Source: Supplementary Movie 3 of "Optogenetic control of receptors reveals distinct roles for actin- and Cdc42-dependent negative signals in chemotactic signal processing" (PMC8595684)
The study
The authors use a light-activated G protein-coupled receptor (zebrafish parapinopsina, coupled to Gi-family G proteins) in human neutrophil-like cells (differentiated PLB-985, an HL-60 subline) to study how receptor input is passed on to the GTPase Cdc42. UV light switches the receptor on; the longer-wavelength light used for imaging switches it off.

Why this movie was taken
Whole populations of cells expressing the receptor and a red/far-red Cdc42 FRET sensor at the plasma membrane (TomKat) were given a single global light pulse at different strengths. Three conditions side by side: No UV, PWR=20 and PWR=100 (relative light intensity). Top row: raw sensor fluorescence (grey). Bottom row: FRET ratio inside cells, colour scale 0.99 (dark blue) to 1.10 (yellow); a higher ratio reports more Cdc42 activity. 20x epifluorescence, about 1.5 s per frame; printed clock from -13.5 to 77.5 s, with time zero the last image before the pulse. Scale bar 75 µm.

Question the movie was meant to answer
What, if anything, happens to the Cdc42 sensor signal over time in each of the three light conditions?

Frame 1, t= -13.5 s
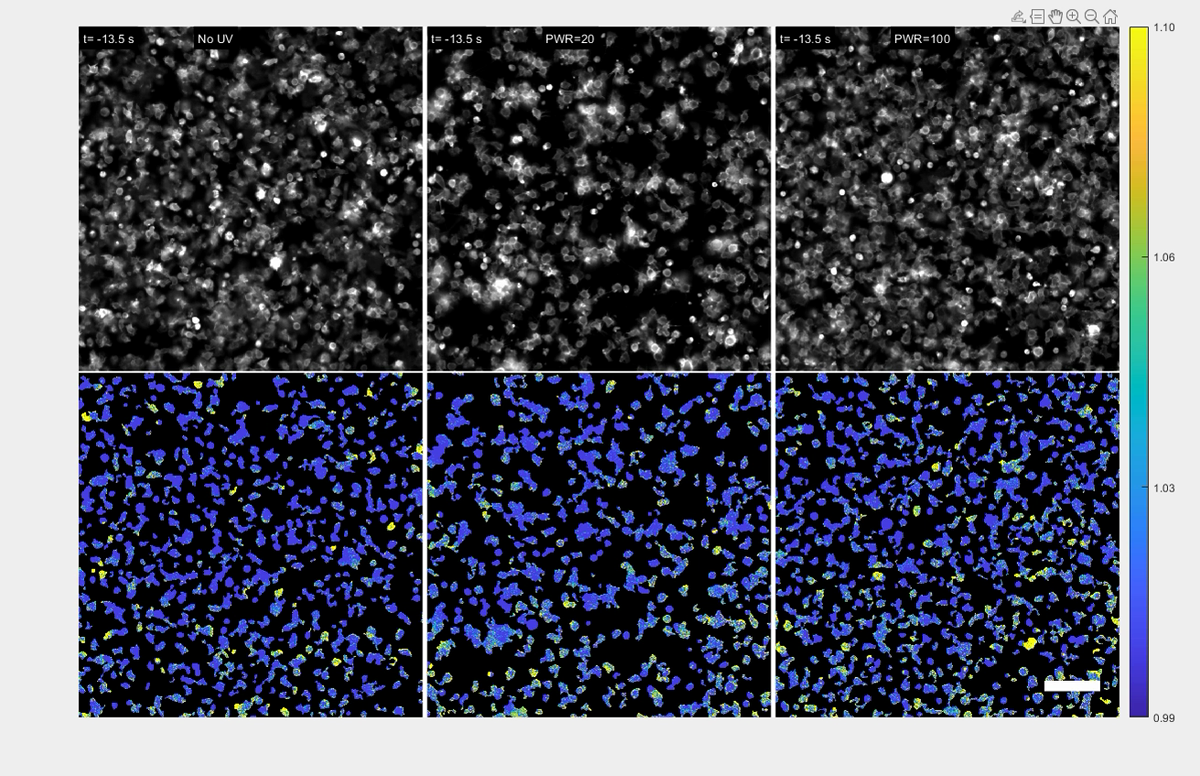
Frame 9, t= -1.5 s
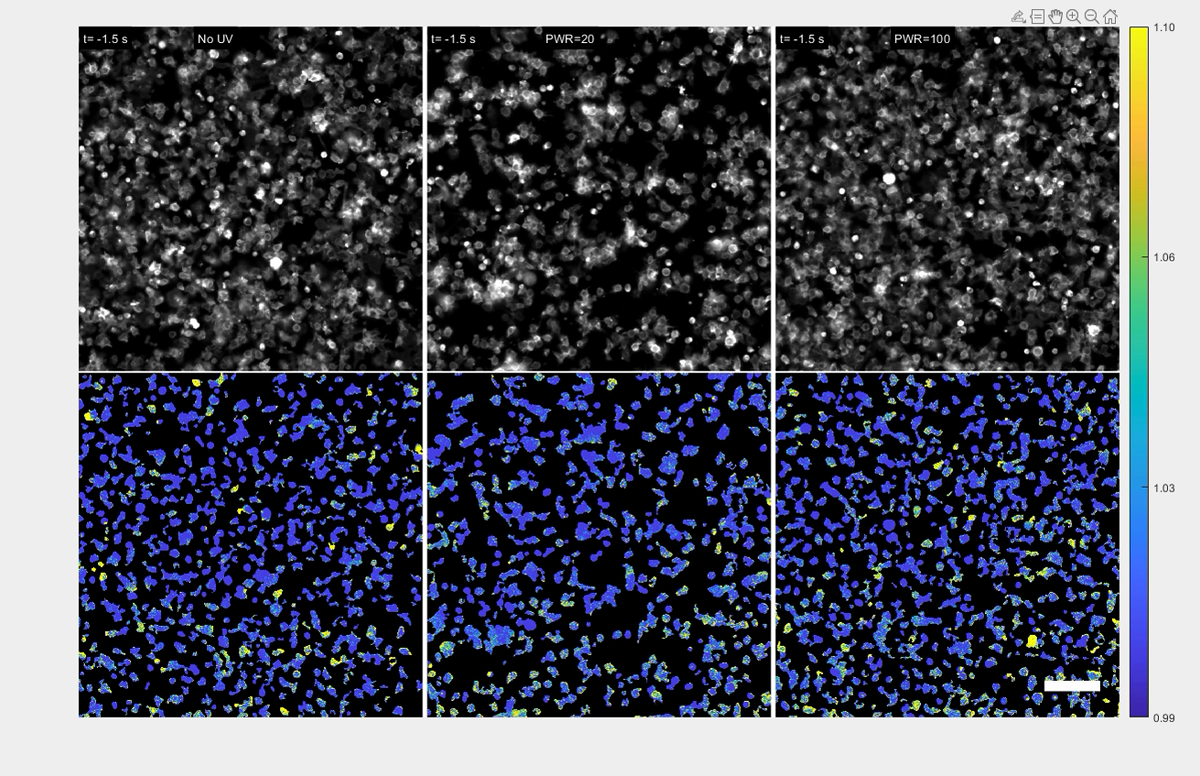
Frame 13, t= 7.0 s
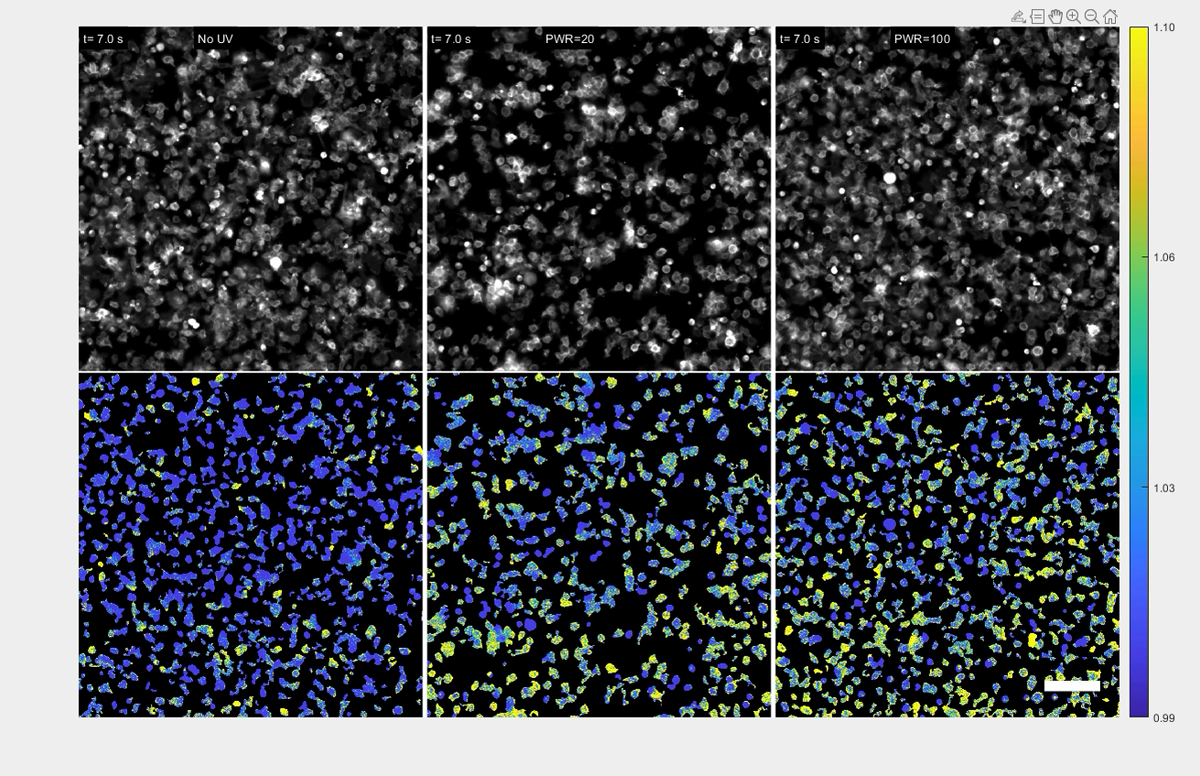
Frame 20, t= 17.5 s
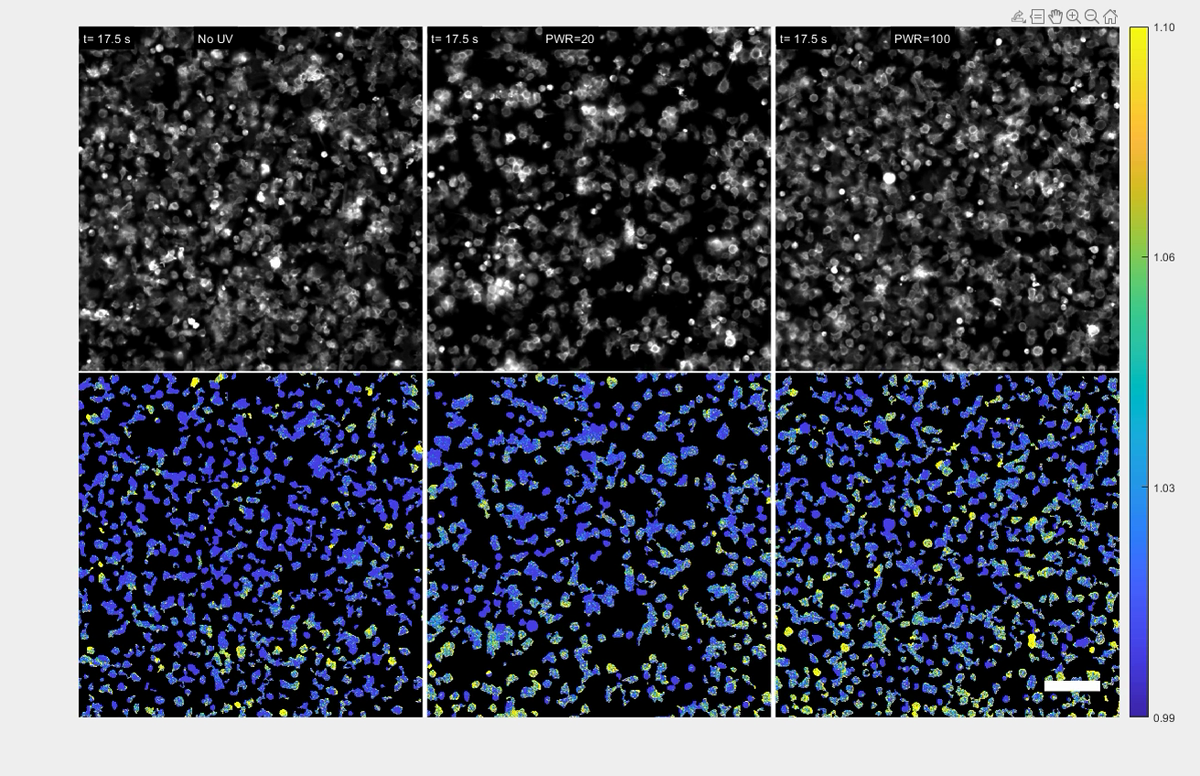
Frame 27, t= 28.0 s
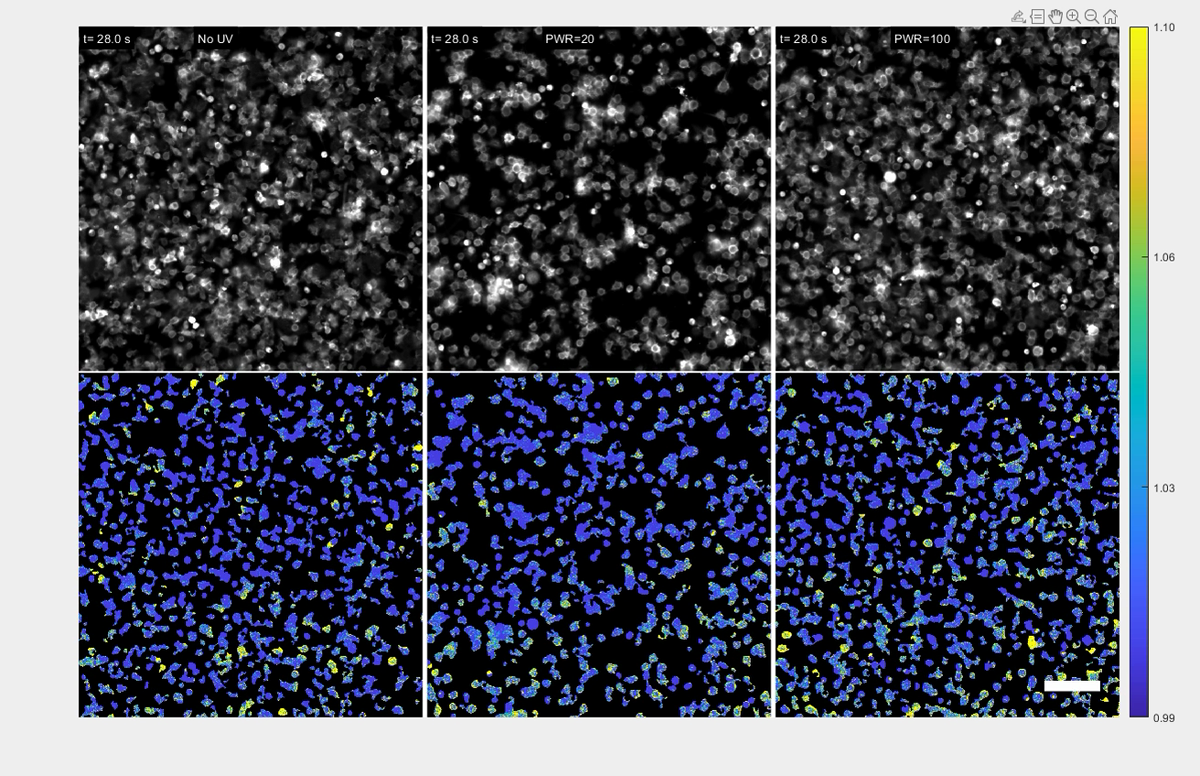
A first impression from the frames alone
Adherent cells nearly stop reshaping while Cdc42 is high, and stay still longer after the stronger pulse. Frames and notes: shape change between images starts to drop by 7 s and falls to half or less of resting level at about 8.5 to 13 s. Loose round cells still jostle and No UV cells keep most of their motion, which argues against a stage or focus artefact. Cells reshape again by about 16 to 17 s (PWR=20) and about 20 s (PWR=100). The background describes only the sensor readout, not an arrest. Established knowledge: Dictyostelium cells can pause and round up ('cringe') after sudden uniform chemoattractant. Inference: a uniform receptor input may erase the front-rear contrast in the edge machinery, or trigger contractility or tension, within seconds and reversibly. Light without functional receptor is not tested in this movie, so a direct UV effect remains possible.

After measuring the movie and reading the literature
Light-triggered receptor briefly slows neutrophil-like cell reshaping
In the two light-pulsed fields of this movie, frame-to-frame reshaping of neutrophil-like cells fell to less than half within about 13 seconds and largely came back within the next several seconds, and a second movie suggests this needs the receptor's light-sensing cofactor.

What is not tested comes first. Cause beyond the retinal requirement is untested: no available movie shows the global pulse with pertussis toxin, in Cdc42-knockout cells, without the receptor, or with actin or myosin marked. There is one field per dose, and single-cell edge speed was not tracked.

What is seen is a drop in reshaping. In the raw images of this movie, frame-to-frame change fell to 47% of resting level at 11.5 s (PWR=20) and 42% at 13 s (PWR=100), in 2 of 2 pulsed fields; the No UV field never fell below 86%. About 85% of 174 and 84% of 177 segmented objects slowed below 0.8 of their earlier motion, against 23% of 171 without UV. Area gained and area lost fell together, and the footprint shrank only about 2%, so visible contraction is not the main change. Drift, focus, brightness and duplicated frames do not explain it.

Supplementary Movie 1 adds three fields. Full-system cells slowed to 0.68 of the UV-without-retinal field and were at 0.85 by the last pulses; neither control field slowed. That makes 3 of 3 activated and 0 of 3 control fields. UV alone is therefore unlikely; retinal plus UV without receptor remains open.

Several measurements narrow the first reader's account. Nearly half of the image change remains, so cells do not nearly stop. Round objects slow as well (0.54), so an effect limited to adherent cells is not shown. Motion is lowest 3-4.5 s after the Cdc42 peak and recovers while the ratio is still raised; regional Cdc42 rise does not predict slowing. Half-recovery is later after the stronger pulse (16.9 against 14.8 s), but depth intervals overlap and field differences could produce this. Half of the most active No UV blocks also lose motion through selection, although 91% do in pulsed fields. Afterwards motion stays at 0.89 and 0.82 of baseline.

The best reading is a brief, partly adapting slowdown downstream of receptor activation. Loss of front-rear contrast and raised tension are equally possible guesses.

Figs 1, 2 and 6, the supplement text and the text read give only sensor readouts for global pulses. Figs 3, 4, 5 and 7 were not opened as images. The nearest opened paper reports stalling before reversal after local rear stimulation. Pausing after a uniform attractant rise is recalled from older work, which I could not open; the kind is probably known and the timing is what may be new.

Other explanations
Direct UV effect: against it, UV without retinal does not slow cells (1 field) and the effect reverses; about 4%. Retinal plus UV acting without the receptor: not tested in any movie; about 8%. Stage, focus, duplicated frames or compression: against it, same-clock No UV field, tiny shifts, stable sharpness; about 2%. For it: No UV also dips to 0.86, so a small common component exists. Mask or colour-scale effect: excluded, raw panels used. Cdc42 itself causes the slowing: for it, Cdc42 rises first; against it, motion recovers before the ratio does and tiles with a larger ratio rise do not slow more (Spearman -0.23, p=0.19; -0.15, p=0.39); no knockout movie; about 15%. Apparent dose effect from field differences in density or health: not excluded, about 45%.

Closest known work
Nearest opened: PMC8595366 (sister paper, passages only): local receptor activation at the rear of HL-60 cells in channels makes reversing cells stall at about 27 s, then reverse (n=78 reversers). Same: optogenetic receptor input followed by loss of movement. Left as new: uniform input, a field-wide drop in reshaping within about 10 s, a no-retinal control, recovery during continued input, timing against Cdc42. PMC10245588 (passages): attractant uncaging on resting neutrophils gives spreading, 5-8% volume loss, then more motility; no seconds-scale arrest in passages read. PMC4900667 (passages): tension limits actin assembly through PLD2/mTORC2; a candidate mechanism only. PMC10553818 (passages): global opto-PI3K changes turning; no arrest in passages read. Recalled, not opened and so not tests: Zigmond and Sullivan 1979 (leukocytes pause and ruffle after a rise in peptide), Futrelle 1982 (Dictyostelium cringe); searches did not return them.

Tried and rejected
Larger local Cdc42 rise gives more slowing: no significant relation. Round-cell exemption: suggested by difference maps, not supported by object counts. Adherent-only slowing: adhesion not measurable. Visible rounding or contraction: footprint change only 2%. Dim versus bright pixels: both slow. High-motion block test: half of No UV blocks also drop, from selection on pre-pulse motion, so it is used only by comparison. Movie 6 outline: one cell, broken masks in the first frames, not used. Not done: tracked single-cell edge speed, prevented by crowding and video scaling.

